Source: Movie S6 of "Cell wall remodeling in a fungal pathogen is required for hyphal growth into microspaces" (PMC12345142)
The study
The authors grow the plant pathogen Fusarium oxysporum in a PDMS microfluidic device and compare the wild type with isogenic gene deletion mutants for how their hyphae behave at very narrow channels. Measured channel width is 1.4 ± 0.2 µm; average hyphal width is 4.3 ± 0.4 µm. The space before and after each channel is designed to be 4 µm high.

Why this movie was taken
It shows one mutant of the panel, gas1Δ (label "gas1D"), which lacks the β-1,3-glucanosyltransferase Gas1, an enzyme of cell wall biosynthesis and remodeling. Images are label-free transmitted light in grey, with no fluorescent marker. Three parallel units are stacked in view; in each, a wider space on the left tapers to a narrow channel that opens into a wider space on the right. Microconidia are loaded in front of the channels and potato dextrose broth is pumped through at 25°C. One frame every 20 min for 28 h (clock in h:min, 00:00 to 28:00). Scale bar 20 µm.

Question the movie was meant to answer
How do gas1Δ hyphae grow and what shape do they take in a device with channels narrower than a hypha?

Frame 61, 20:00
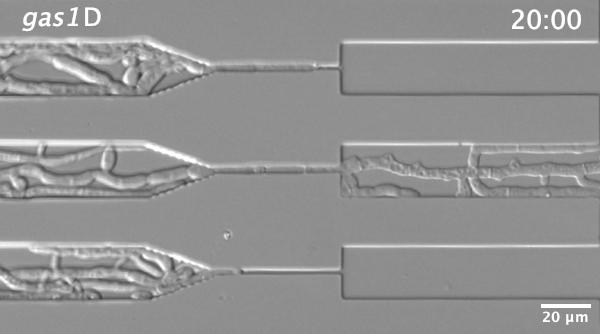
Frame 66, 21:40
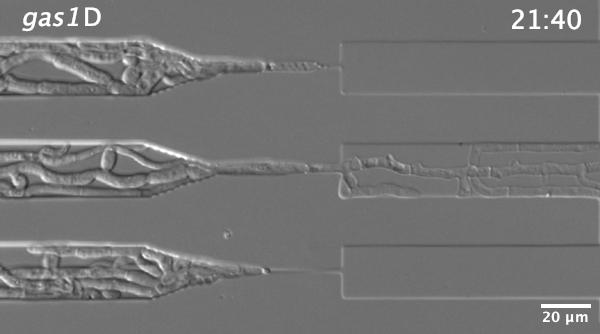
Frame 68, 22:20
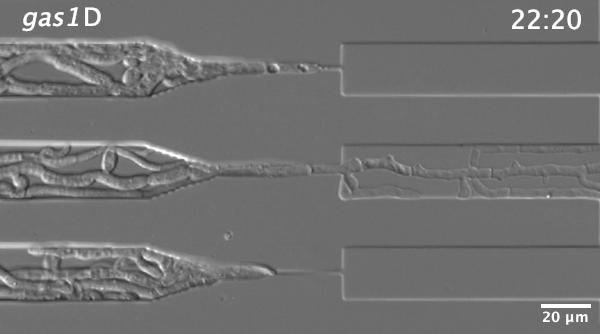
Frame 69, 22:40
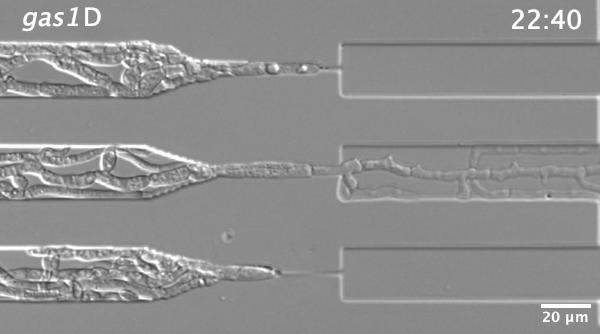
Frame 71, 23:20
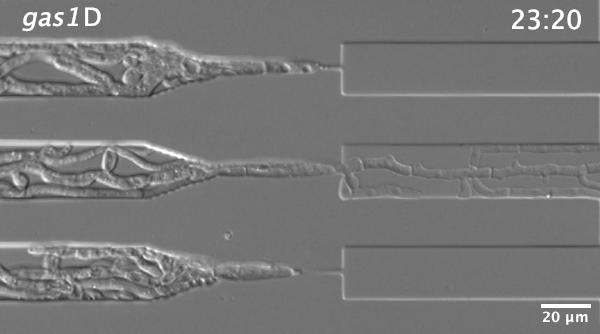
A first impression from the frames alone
The medium beyond the channels becomes optically denser than the PDMS within about 1-1.5 h and stays so. Seen: the bright and dark sides of the far chamber walls weaken at 20:00, nearly vanish at 20:40, and are reversed from about 21:20 to the end. The entry-side walls keep their polarity. Focus does not explain it: the specks flip between bright and dark with focus both before and after, while the walls kept one polarity for 20 h and then hold the opposite one. The far hyphae lose contrast against the medium in the same frames. Established: broth has an index close to water (about 1.33-1.34) and PDMS about 1.41, so a reversal needs a very concentrated solution or a different liquid; air or a collapsed roof would not reverse the sign. Inference: water leaves the far side faster than broth replaces it, perhaps because the fungus has plugged the channels. The background does not mention this. It would mean the far side is no longer ordinary broth after about 20:00, which affects any score of passage taken late.

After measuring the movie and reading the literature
Liquid beyond narrow channels turns syrup-like
In two of six fungus-on-a-chip movies examined, the liquid on the exit side becomes optically denser than the silicone walls (in a third it only comes to match them), most likely because it dries to a concentrate; why it dries, and whether this stops the fungus, is untested.

What cannot be tested comes first: there is no fungus-free device, tracer, index reading, pump log or view of the rest of the arm. The optical change is seen; its cause and its effect on the fungus are untested.

The exit side of the gas1Δ device stops being ordinary broth. In two far chambers without fungus the wall polarity holds for 19 h, passes zero at about 21:00 and stays reversed at 35-40% of its former strength, while entry-side upper walls keep their sign. The colonised chamber and the wall facing the shared outlet flip too. Focus, tilt and air do not do this, and roof collapse alone cannot reverse the sign.

The count is modest: clear reversal in 2 of 8 recordings. The second is chs5Δ in bright field, where near and far wall profiles agree at 04:20 and are anticorrelated from 06:00, at -0.88 or below in 13 of 14 frames. tsc2Δ fades to zero over a day, with a reversal near noise. fmk1Δ and ck1Δ do not change, and wild type and both mpk1Δ runs show no lasting reversal by eye.

The likeliest reading is that the liquid has concentrated past the PDMS index, which by textbook values means nearly half solids. Loss of water behind channels throttled by hyphae fits the one-way flow plan, open blotted outlets and the fact that all channels in view were entered in 3 of 3 changed recordings. But filled channels in fmk1Δ and ck1Δ show no change, tsc2Δ contrast was already low at the start, and a stopped pump or dry room would look the same. I put plugging at about even odds.

The biological consequence is possible, not shown. The paper counts hyphae that pass 'and continued growing normally'. In chs5Δ two of three tips stop just past the exit as far contrast falls, and the one colonised gas1Δ unit beads and stops. In tsc2Δ, hyphae in three of three units keep growing as contrast fades, and mild osmolarity helps these mutants.

The passages and figures examined do not comment on the change, though Fig 1A prints it for tsc2Δ; Fig 3 and the holographic movies remain unopened. Drying of fungal chips is known (PMC7481688). What is left is a new case of a known hazard, readable from wall polarity. Separate exit-side perfusion, with and without fungus, would decide.

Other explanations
1. Focus, tilt or display as sole cause (under 3%): near-side sign kept in the same frames; opposite near/far polarity in one bright-field plane. Focus does limit onset timing and the channel gradient.
2. Air (under 2%): would strengthen same-sign contrast; passage through zero is smooth.
3. Roof collapse or thinning (about 5% for gas1Δ and chs5Δ; more open, about 20%, for tsc2Δ, where contrast mainly vanishes): cannot alone reverse the sign.
4. Another liquid or an operator event (about 8%): none in Methods; crossing takes about 1.3 h (gas1Δ), a few hours (chs5Δ), over 20 h (tsc2Δ). Not directly excluded.
5. Fungal secretion as main cause (about 4%): 2 of 2 fungus-free gas1Δ far chambers change with the colonised one, but all share an outlet.
6. Concentration from stopped pump, empty syringe or dry room rather than plugging (about 30%): stated 5 mL at 12 mL/h would last under half an hour, though an earlier paper used 0.8 µl/h, so a unit error is likely. Equally compatible with the images.

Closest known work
Nearest opened: PMC7481688 (keyword passages), hyphae in PDMS microchannels. Same: drying is a recognised hazard (water-saturated atmosphere in pre-incubation, channels with 'obvious signs of drying' excluded). Differs: distal chamber perfused separately; no index match or reversal in the passages read.
PMC8092280 (opened, keyword passages): same group and same one-way device, 0.8 µl/h; no evaporation or clogging in the passages returned.
PMC9599855 (search abstract only): PDMS permeability causes pervaporation and harms day-long experiments.
PMC6011063 (search abstract only): medium in PDMS plates exceeds 600 mOsm/kg over days.
Left as new: only that, in 2 of 8 recordings of this device, the exit-side medium passes the PDMS index and can be read from wall polarity. Five relevant searches (29, 30, 31, 37, 39) found no such report.

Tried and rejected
- Focus as sole cause: rejected.
- Front starting at outlet or channel: not resolved at 20 min sampling.
- Exponential fit and Péclet estimate of the channel gradient: failed; series not monotone because of focus.
- Frame-change peak in far hyphae (1-r up to 0.37, 21:20-21:40) as evidence of death: confounded by the contrast change.
- chs5Δ wall minima/maxima: not sign-specific, replaced by profile correlation; sharply focused frames there are uninformative, frame 1 even gives -0.48 at noise amplitude.
- Plugging in view as sufficient: rejected by fmk1Δ and ck1Δ.
- tsc2Δ as a full reversal: downgraded, values of -1 to -4 are near noise.
- Fig S1E as a reversal: rejected, same sign.
- Tip arrest: judged by eye, not tracked.

